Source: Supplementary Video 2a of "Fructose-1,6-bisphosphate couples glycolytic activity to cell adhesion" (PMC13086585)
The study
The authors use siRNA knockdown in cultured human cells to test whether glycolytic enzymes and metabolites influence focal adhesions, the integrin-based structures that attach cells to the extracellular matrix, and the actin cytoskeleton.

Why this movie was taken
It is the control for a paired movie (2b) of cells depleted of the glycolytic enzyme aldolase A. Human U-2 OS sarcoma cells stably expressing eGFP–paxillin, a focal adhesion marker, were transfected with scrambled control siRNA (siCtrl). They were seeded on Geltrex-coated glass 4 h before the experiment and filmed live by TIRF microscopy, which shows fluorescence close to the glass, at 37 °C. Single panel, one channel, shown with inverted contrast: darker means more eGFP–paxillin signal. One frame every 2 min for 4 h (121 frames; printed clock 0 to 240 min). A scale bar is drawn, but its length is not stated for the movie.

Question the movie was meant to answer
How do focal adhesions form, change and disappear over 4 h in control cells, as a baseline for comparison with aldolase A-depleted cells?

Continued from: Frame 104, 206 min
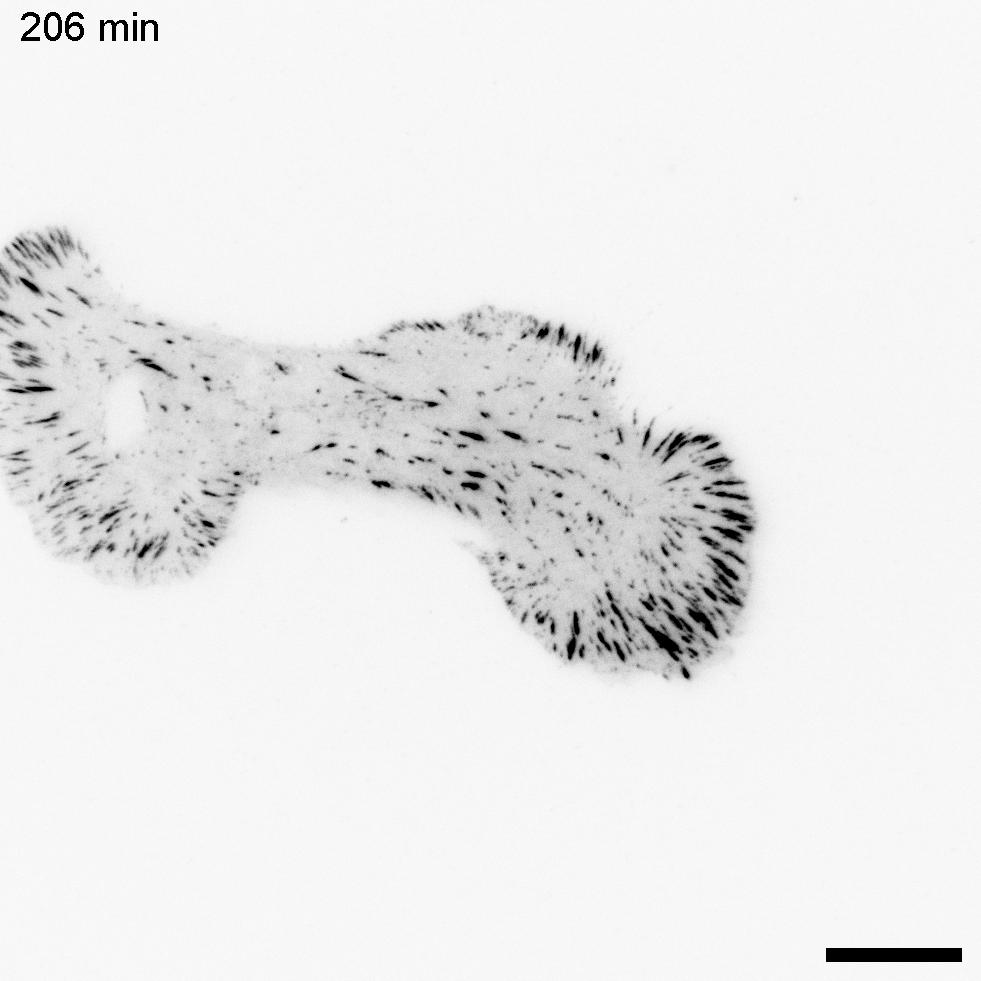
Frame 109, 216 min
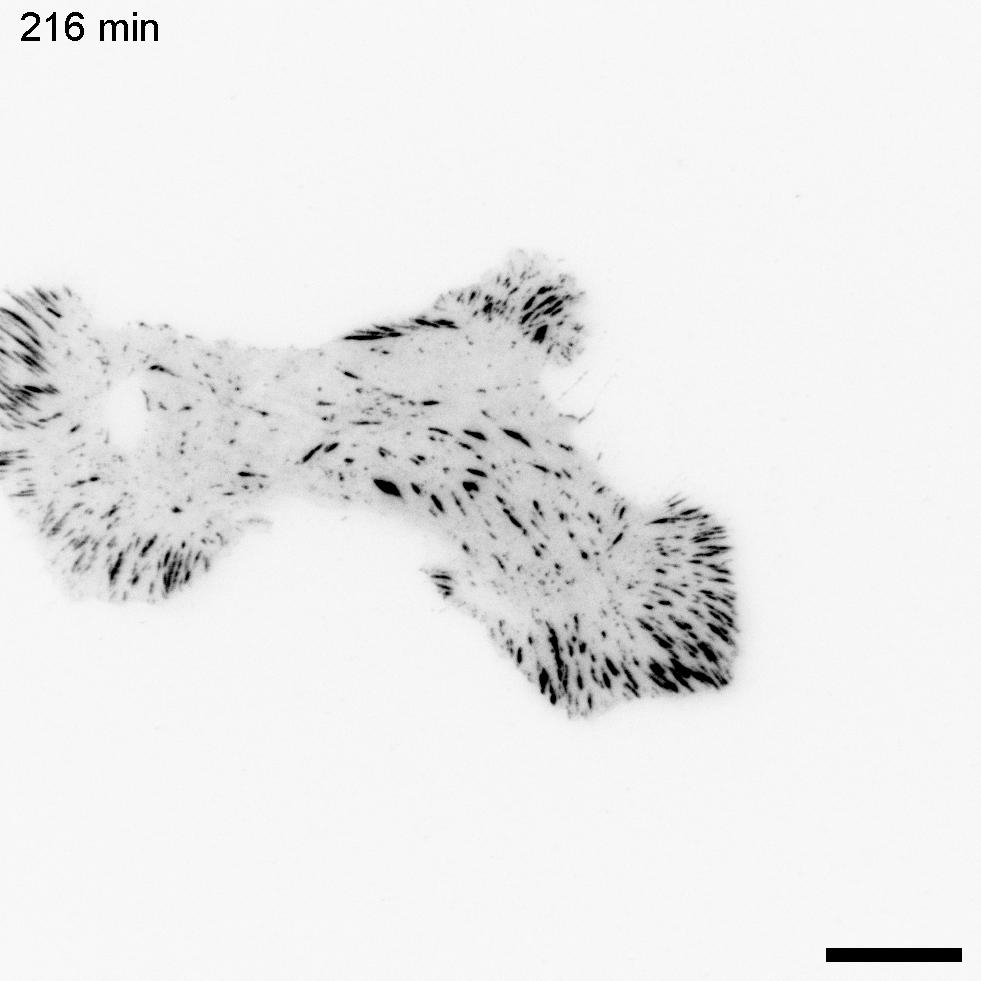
The cell turns its retracting shoulder into a new protrusion, so the broad load-sharing margin I suggested at 206 min did not last. The shoulder's cleft side keeps withdrawing, leaving retraction fibres, and its plaques crowd into a narrow knob by 210–212 min. From 214 min a finely adhered lamella pushes beyond them, so strong adhesion and retraction again precede protrusion at the same site. Along its body-side flank, plaques merge or lengthen into thick, edge-parallel streaks, probably anchoring a tensed peripheral actin bundle.

The lower corner advances a faint rim at 208–210 min, then fills it with radial plaques. Its outer edge flattens and draws back slightly as plaques crowd at the corner. The fan's body-side margin loses fine adhesions, though a small spur gains several by 216 min. Under the body, one anchor thickens markedly and others align toward this corner, consistent with tension along that axis.

At the former tail, the upper corner retracts while its plaques lengthen; the lower margin advances slightly but withdraws on the body side.

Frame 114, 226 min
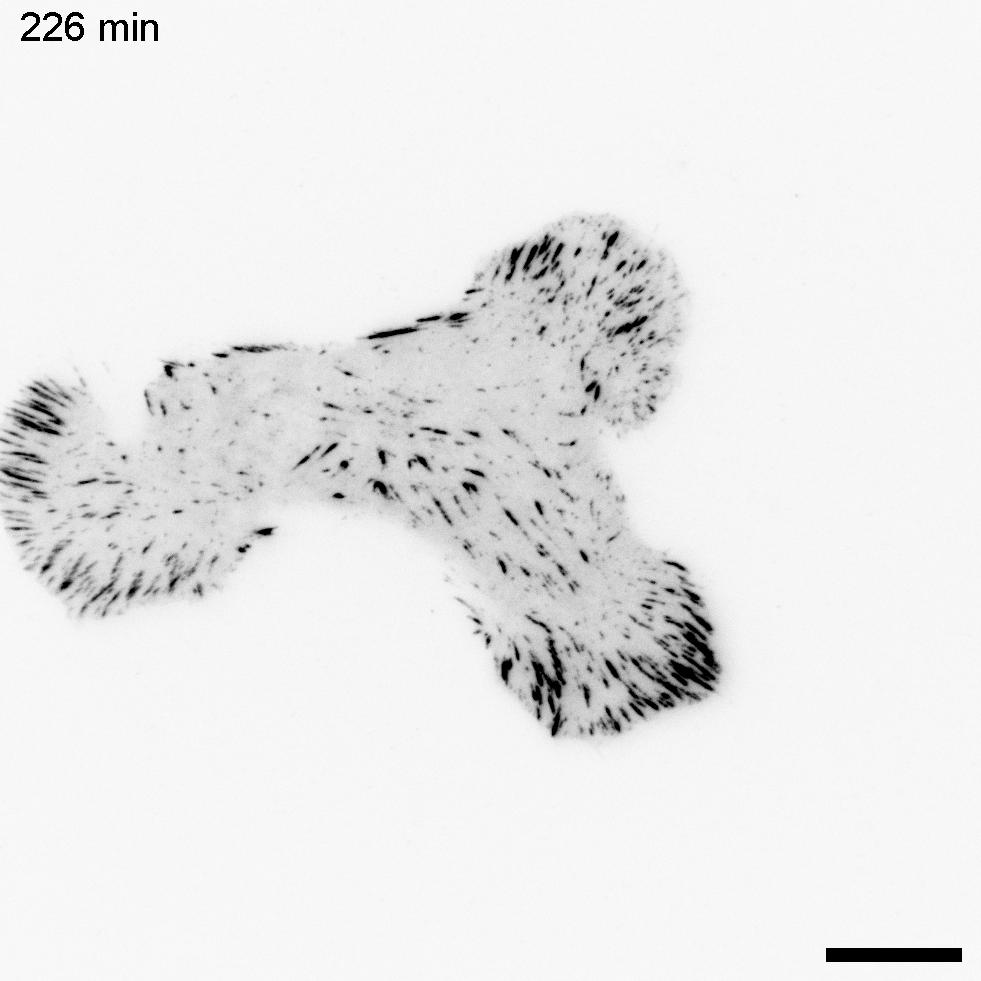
The cell commits its strongest protrusion to the shoulder, while its two other ends give ground on their outer or upper sides and advance only modestly along their lower margins. The new lamella grows steadily into a broad fan, and the knob's crowded plaques disperse among smaller, roughly radial adhesions. By 226 min its margin has only fine adhesions, with stronger plaques behind, consistent with assembly and maturation during Arp2/3-driven growth. The edge-parallel streak at its base narrows but persists, and similar streaks form along the adjoining body margin from about 220 min, probably anchoring tensed peripheral actin as the cell stretches.

The lower corner's outer side retracts and its plaques crowd together, while a thin rim extends below them from 220 min. Its small spur strengthens until 222 min, then thins and withdraws. The body anchor that thickened earlier is largest at 218 min and shrinks clearly by 224 min, so any added load there was probably brief.

The former tail pulls its upper corner down and inward, opening the enclosed gap into a notch by 222 min; much of its outer margin lies beyond the field. Its dense outer plaques remain, so attachment persists or is rebuilt during retraction.

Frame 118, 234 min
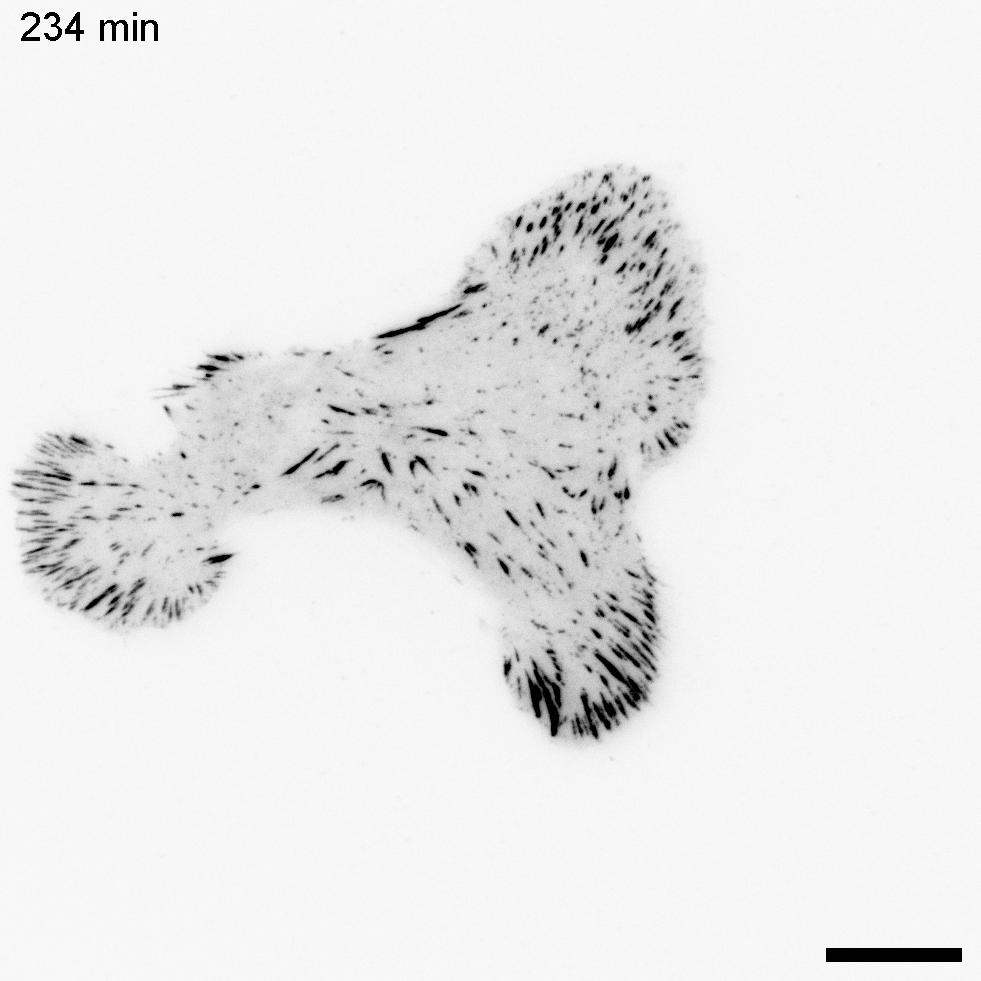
The cell puts still more of its protrusion into the shoulder while its other two ends shrink, so it is probably repolarising in that direction, although earlier reversals here did not last. The fan advances upward and outward. A nearly adhesion-free rim at its crest at 232 min carries small plaques by 234 min, and the thick plaque at its cleft-side base disperses by 232 min. The fan also spreads into the cleft, where small plaques gather on the facing margin.

The lower corner narrows from both sides. Its fine body-side adhesions disappear, but its outer plaques draw in with the edge and become long and parallel, consistent with sliding or biased turnover under actomyosin pull. The former tail rounds up as its upper corner and neck withdraw, with one plaque thickening at its lower shoulder by 230 min.

The edge-parallel streak beside the fan merges and tilts with the margin, while neighbouring ones fade, so any peripheral actin bundle is probably being re-anchored.

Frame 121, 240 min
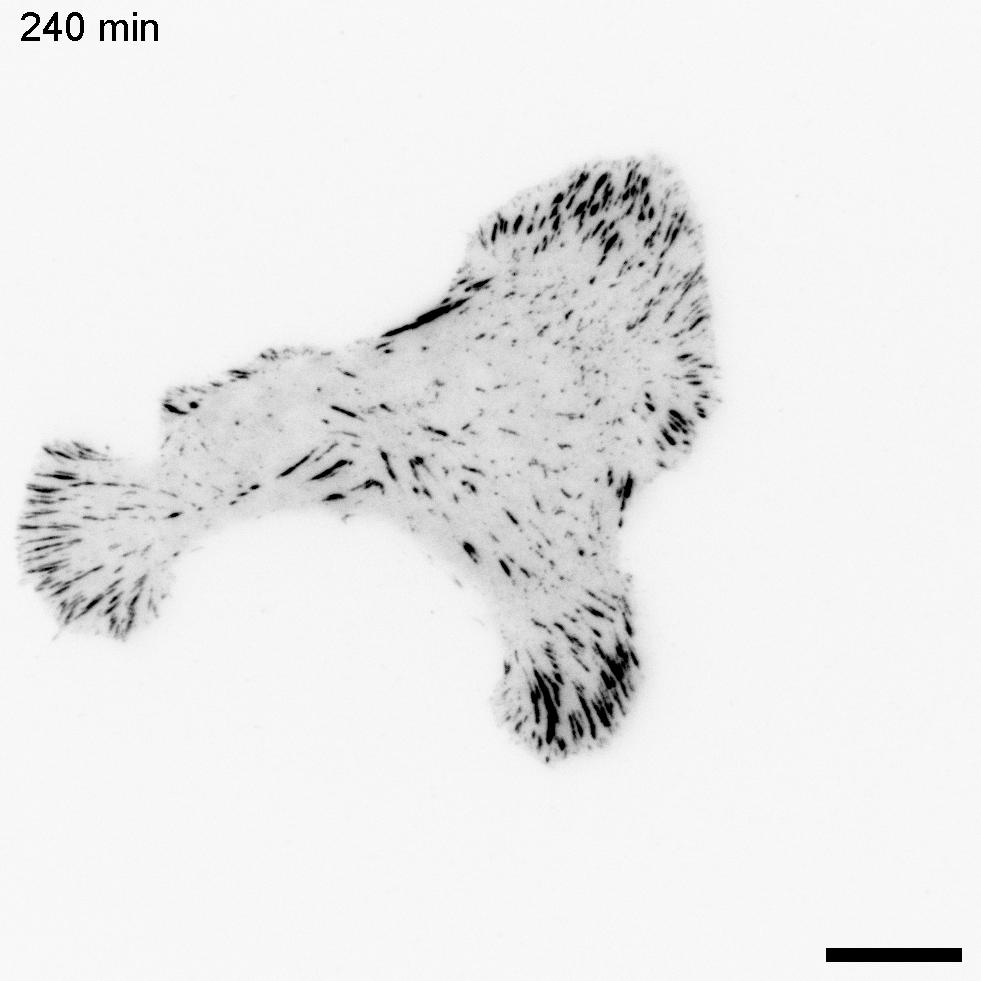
The cell ends the movie still protruding mainly through the shoulder, but small lamellae elsewhere show that it has not settled on one front. The fan edges outward while plaques near its crest thicken, consistent with maturation as its advance slows. On the cleft side, one plaque cluster strengthens behind a thin new rim, and plaques deeper in the cleft merge into an edge-parallel streak, perhaps anchoring a contractile actin bundle.

The lower corner's outer side retracts and its plaques crowd further, yet by 240 min its tip and body side extend a lamella with tiny adhesions, so it is not simply shrinking. The former tail's neck narrows sharply as its lower-shoulder plaque disappears by 238 min. The body margin above the notch swaps retracting plaques for a finely adhered edge.

This control cell's baseline is thus continual, local adhesion assembly, maturation and loss, with repeated changes of direction. It did migrate for a time: its centre moved about half a cell width toward the former tail by 80 min, then came more than halfway back.

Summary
This control U-2 OS cell advances where new lamellae gain small paxillin-containing adhesions. It withdraws where plaques crowd, move inward or disappear, probably as actomyosin pulls on them; actin and myosin are not imaged. At 0 min one broad front opposes a narrow tail. By 24 min the middle of that front has retracted while the tail spreads, and by 54–68 min polarity has reversed, with the front's lower lobe becoming a trailing strand whose distal anchor dissolves by 88 min. This carries the cell's centre about half a cell width (two scale-bar lengths) by 80 min. The upper lobe, however, protrudes again from about 66 min, the advance stalls, and a new lamella erupts below that lobe at 114 min. The cell moves briefly broadside by 138 min, is again stretched between two adhesive ends by 172–196 min, and from 214 min sends out a shoulder fan, ending three-lobed at 240 min and less than one scale-bar length from where it began. Local control of protrusion and adhesion thus produces repeated repolarisation, possibly because no end stays dominant for long.

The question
The movie answers this partly. Assembly is clearest at new margins: at 174–184 min a nearly adhesion-free lamella fills with radial plaques that thicken within minutes. Change shows as plaques crowd and shift inward at 46–54 and 188–194 min, though sliding cannot be separated from biased turnover. Loss shows at retracting edges (16–24 min), behind advancing ones (36–46 min), and under the body, where a long anchor breaks up by 54 min. Adhesions cover about 15% of the footprint at the start and 12–13% from 60 min on, so gain and loss then nearly balance. Of the area they occupy, about half is still occupied 6 min later, 39% after 10 min, and after 2 h only the 10% or so expected by chance; sliding and disassembly both contribute. The control cell of movie 1a keeps 47% after 10 min and the aldolase A-depleted cell of 2b 46%, so on this measure two controls differ as much as control and knockdown, and any aldolase effect needs many cells. Two-minute sampling can miss short-lived adhesions, membrane lifting from the glass can mimic disassembly, and part of the former tail lies outside the field at about 90–135 and 168–230 min.

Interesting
1. The adhesion-free gap enclosed at 54 min stays fixed relative to the glass while surrounding edges reverse. The cell opens it at 146–152 min, closes around it again, and leaves it as a notch from 222 min; the spot is never covered in 4 h, even before the cell reaches it. This favours a poorly coated patch or small obstacle over a fold that travels with the cell. I am confident it is stationary, moderately confident of a substrate cause. Labelled matrix plus a membrane dye with confocal imaging would test it.

2. Protrusion restarts beyond crowded plaques during or soon after retraction (about 66 and 214 min). Compacted adhesions might recruit Rac activators, as a paxillin–GIT1–PIX complex is reported to do at leading edges (PMC6930425), or simply survive until tension eases. The sequence is clear, causality weak. Rac biosensors with local optogenetic Rac or Rho control would test it.

3. Edge-parallel plaques recur on concave margins (68, 94–96 and 216–240 min), possibly anchoring contractile arcs that set cell shape. In U2OS cells, thick bundles formed by fusing arcs enlarge paxillin plaques and align them along the bundle (PMC4714978). I am moderately confident. Imaging actin and myosin II, with traction force microscopy and laser cutting of the arcs, would test it.

